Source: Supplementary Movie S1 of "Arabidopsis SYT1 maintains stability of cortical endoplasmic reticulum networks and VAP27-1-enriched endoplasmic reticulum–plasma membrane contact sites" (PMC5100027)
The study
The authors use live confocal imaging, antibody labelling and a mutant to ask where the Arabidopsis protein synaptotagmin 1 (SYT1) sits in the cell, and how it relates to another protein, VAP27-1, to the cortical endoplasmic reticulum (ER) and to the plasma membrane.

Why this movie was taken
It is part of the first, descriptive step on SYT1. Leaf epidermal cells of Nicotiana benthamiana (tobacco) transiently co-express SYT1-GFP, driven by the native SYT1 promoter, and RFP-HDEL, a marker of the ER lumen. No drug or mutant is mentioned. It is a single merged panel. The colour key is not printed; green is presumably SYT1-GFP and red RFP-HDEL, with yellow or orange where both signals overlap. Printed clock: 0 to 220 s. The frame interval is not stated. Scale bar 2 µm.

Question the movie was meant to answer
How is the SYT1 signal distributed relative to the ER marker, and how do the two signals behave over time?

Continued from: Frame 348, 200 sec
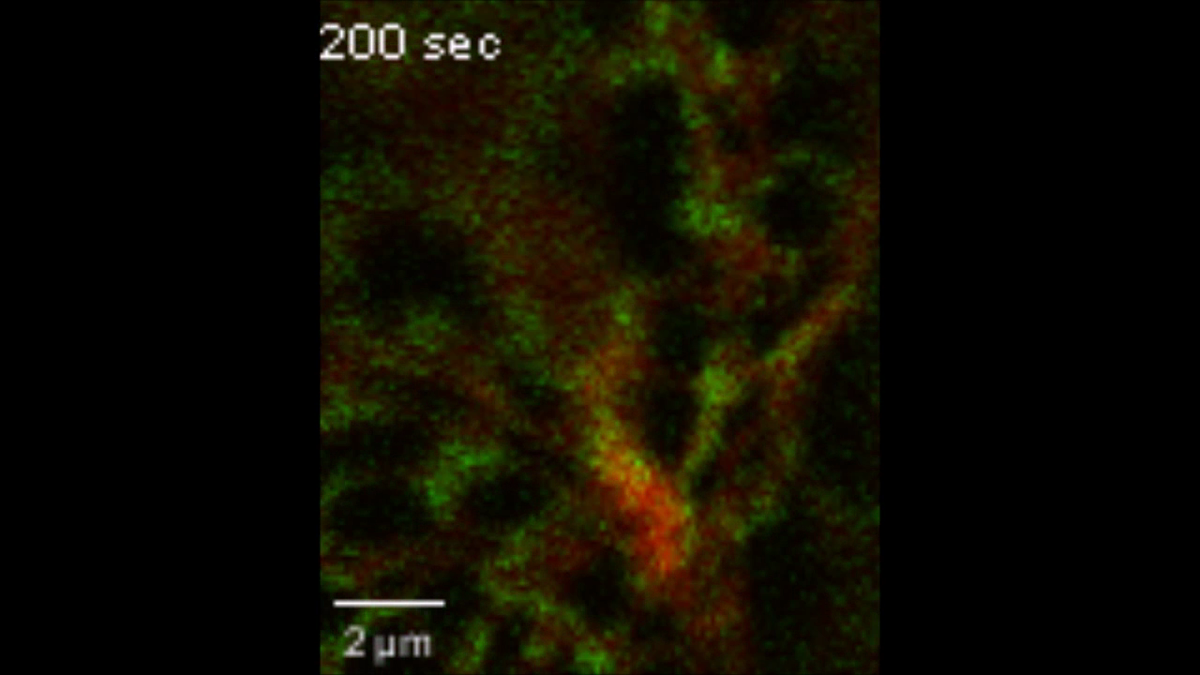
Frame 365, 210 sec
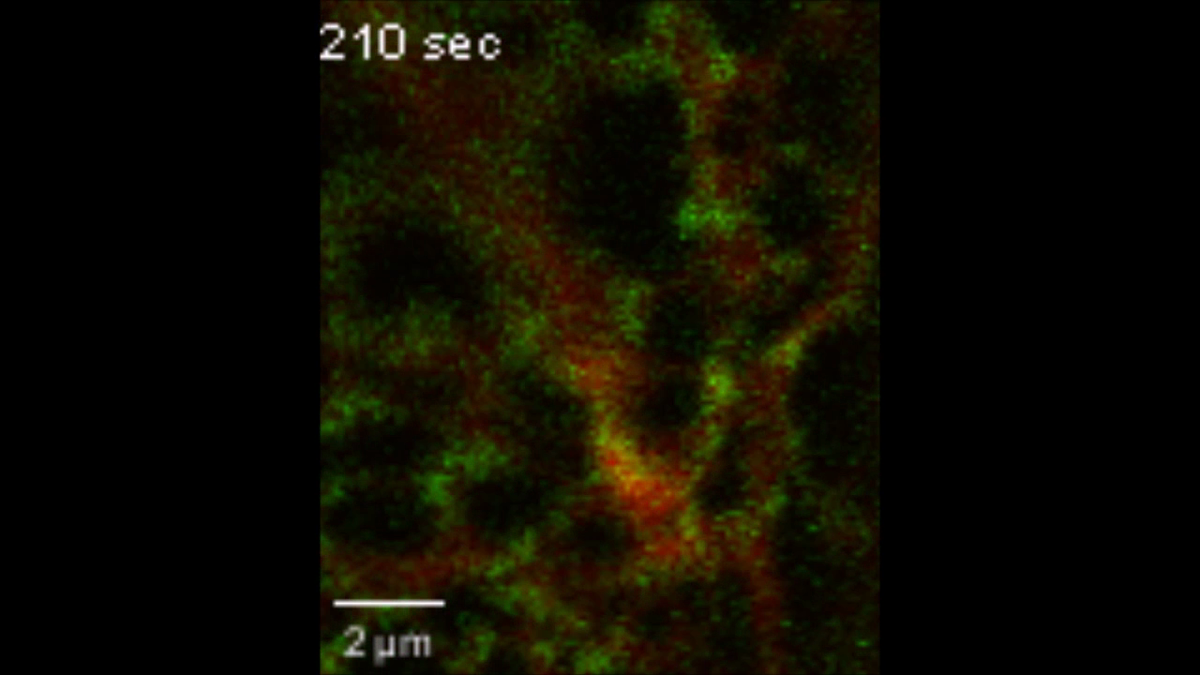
The ER spreads the lumen-rich band into a branched network. RFP-HDEL stays concentrated where the band leaves the lower junction, but its far half dims and breaks up. A mesh of weaker strands with speckled SYT1 now connects that end to the mesh wall on its right, and a new lumen strand continues downward from there. The band has probably opened into tubules that share its contents, as the earlier mass did, although ER entering focus could add strands.

Higher up, ER withdraws from the left side of the upper mesh, nearly doubling its width to about 2 µm, while lumen lines its lower-left edge and collects just above the lower junction. Actomyosin pulling could do both. The SYT1 patch on the mesh's opposite edge hardly moves and looks more compact.

The right-hand junction also holds, slightly narrower, and its strand still meets the band although the band has changed shape, which supports a real connection. The hooked lower-left domain persists as lumen brightens in a separate strand below it.

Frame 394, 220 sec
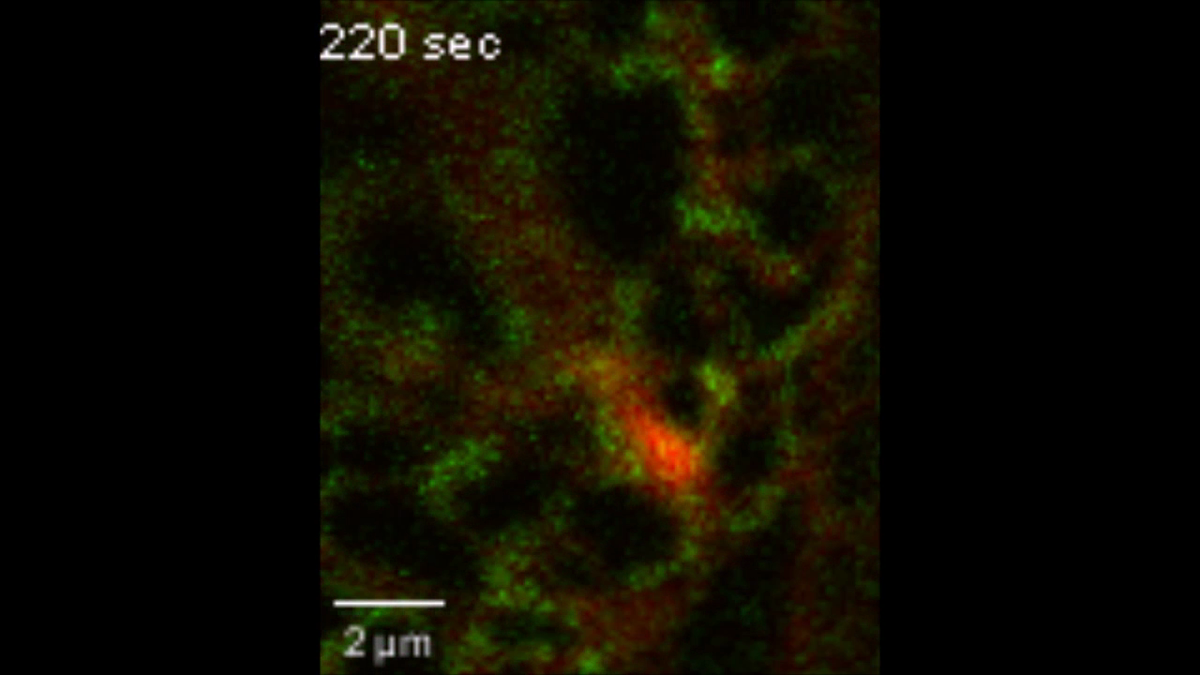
The ER gathers its lumen back into one compact mass, the reverse of the branching seen 10 seconds earlier. RFP-HDEL concentrates into its brightest late accumulation, a body about 2 µm long and 1 µm wide between the lower and right-hand junctions, while the strands beyond it lose lumen and the small opening beneath widens from about 1.4 to 2.6 µm, rimmed by speckled SYT1. Tubules have probably been drawn back into a sheet or swollen cisterna by actomyosin, though focus could contribute.

The mass shifts about 0.7 µm toward the right-hand junction, and the lower junction loses part of its SYT1: some stays on the mass's left side, where the two markers overlapped before, while some now lies along its lower edge. This is the largest 10-second change in SYT1 pattern in the movie, so this site is not rigidly held. The right-hand junction holds, and its strand still joins the mass, now shorter. The upper junction also stays, while the lower-left domain keeps its upper arm but loses part of its hook.

Over 220 seconds, then, SYT1 is enriched at parts of the ER that reshape but mostly outlast the lumen around them: the first and last SYT1 patterns still correlate at about 0.6, against 0.2 for RFP-HDEL. This fits local anchoring; plasma membrane binding remains an inference.

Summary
Cortical ER forms a connected network that keeps reshaping, probably pulled by actomyosin, while SYT1 is enriched in domains that mostly stay put. From 0 to 50 s, RFP-HDEL drains from some ER regions, especially on the left, and fills others, opening and closing meshes; by 50 s one SYT1 patch sits on an ER strand left between openings. Between 60 and 100 s, strands cross meshes, straighten, bend and disappear, while SYT1 remains at the upper junction, right-hand junction and lower-left domain. From 100 to 150 s, the lumen marker shifts repeatedly between strands and sheets. It condenses into a mass about 2 µm wide by 160-170 s, is drawn into bands at 190-200 s, partly branches at 210 s and is compact again at 220 s. SYT1 is not wholly independent: it rises with the lumen at the right flank of the central mesh by 170 s, and the lower junction loses part of its SYT1 in the last 10 s. SYT1 signal declines by about a third on the left and grows by a similar share on the right, so simple bleaching does not explain the fading; a tilt in focus or ER redistribution could. The persistence fits local anchoring, perhaps through SYT1 binding plasma membrane lipids, but neither the plasma membrane nor actin is labelled.

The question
SYT1 lies along the ER network but unevenly: it is enriched in patches at mesh edges and junctions, with weaker signal on some tubules. Its overlap with RFP-HDEL is partial: about four fifths of the brightest SYT1 area lies on the brightest third of the lumen signal, but only about half on the brightest eighth. The overlap changes mainly because the lumen moves. The two signals behave differently over time: across 100 s the SYT1 pattern keeps a correlation near 0.8 with itself and RFP-HDEL about 0.4, falling to 0.6 and 0.2 over 220 s. The right-hand junction is the steadiest site, usually within about 0.2 µm while lumen masses shift by micrometres beside it. In other work SYT1 marks immobile cortical ER tubules (PMC7337092), which agrees. Frames at 0, 50, 100, 170 and 220 s show this best. The movie answers the descriptive question clearly for this field, but only partly explains it. It cannot show plasma membrane contact or whether SYT1 molecules exchange within a domain.

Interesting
First, the lower-left SYT1 domain loses about 70% of its RFP-HDEL signal by 220 s but only about 30% of its SYT1. I am confident of that loss, but the whole left side of the field loses about 60% of its lumen marker, so most of it is probably regional rather than exclusion of lumen from the domain. A second ER membrane marker and correlative electron microscopy could separate thinning of the ER from loss of focus.

Second, a lumen-rich mass forms between the lower and right-hand junctions by 160 s and stays in that area to the end, changing shape between patch, band and branches. Retained junctions might make lumen collect there, but a local stream of cytoplasm, chance or focus could explain one site. Faster volumetric imaging with labelled actin, with and without *syt1* loss, would help.

Third, domains differ in persistence: the right-hand junction stays compact and brightens, while the central mesh's left flank gradually loses about half its contrast and the upper junction spreads by about 0.4 µm. Tethers may differ in strength or lipid environment. I am moderately sure of the difference, but not that it is molecular, because the left of the field fades generally; FRAP (fluorescence recovery after photobleaching) of individual patches, C2-domain mutants and a plasma membrane marker could test this.

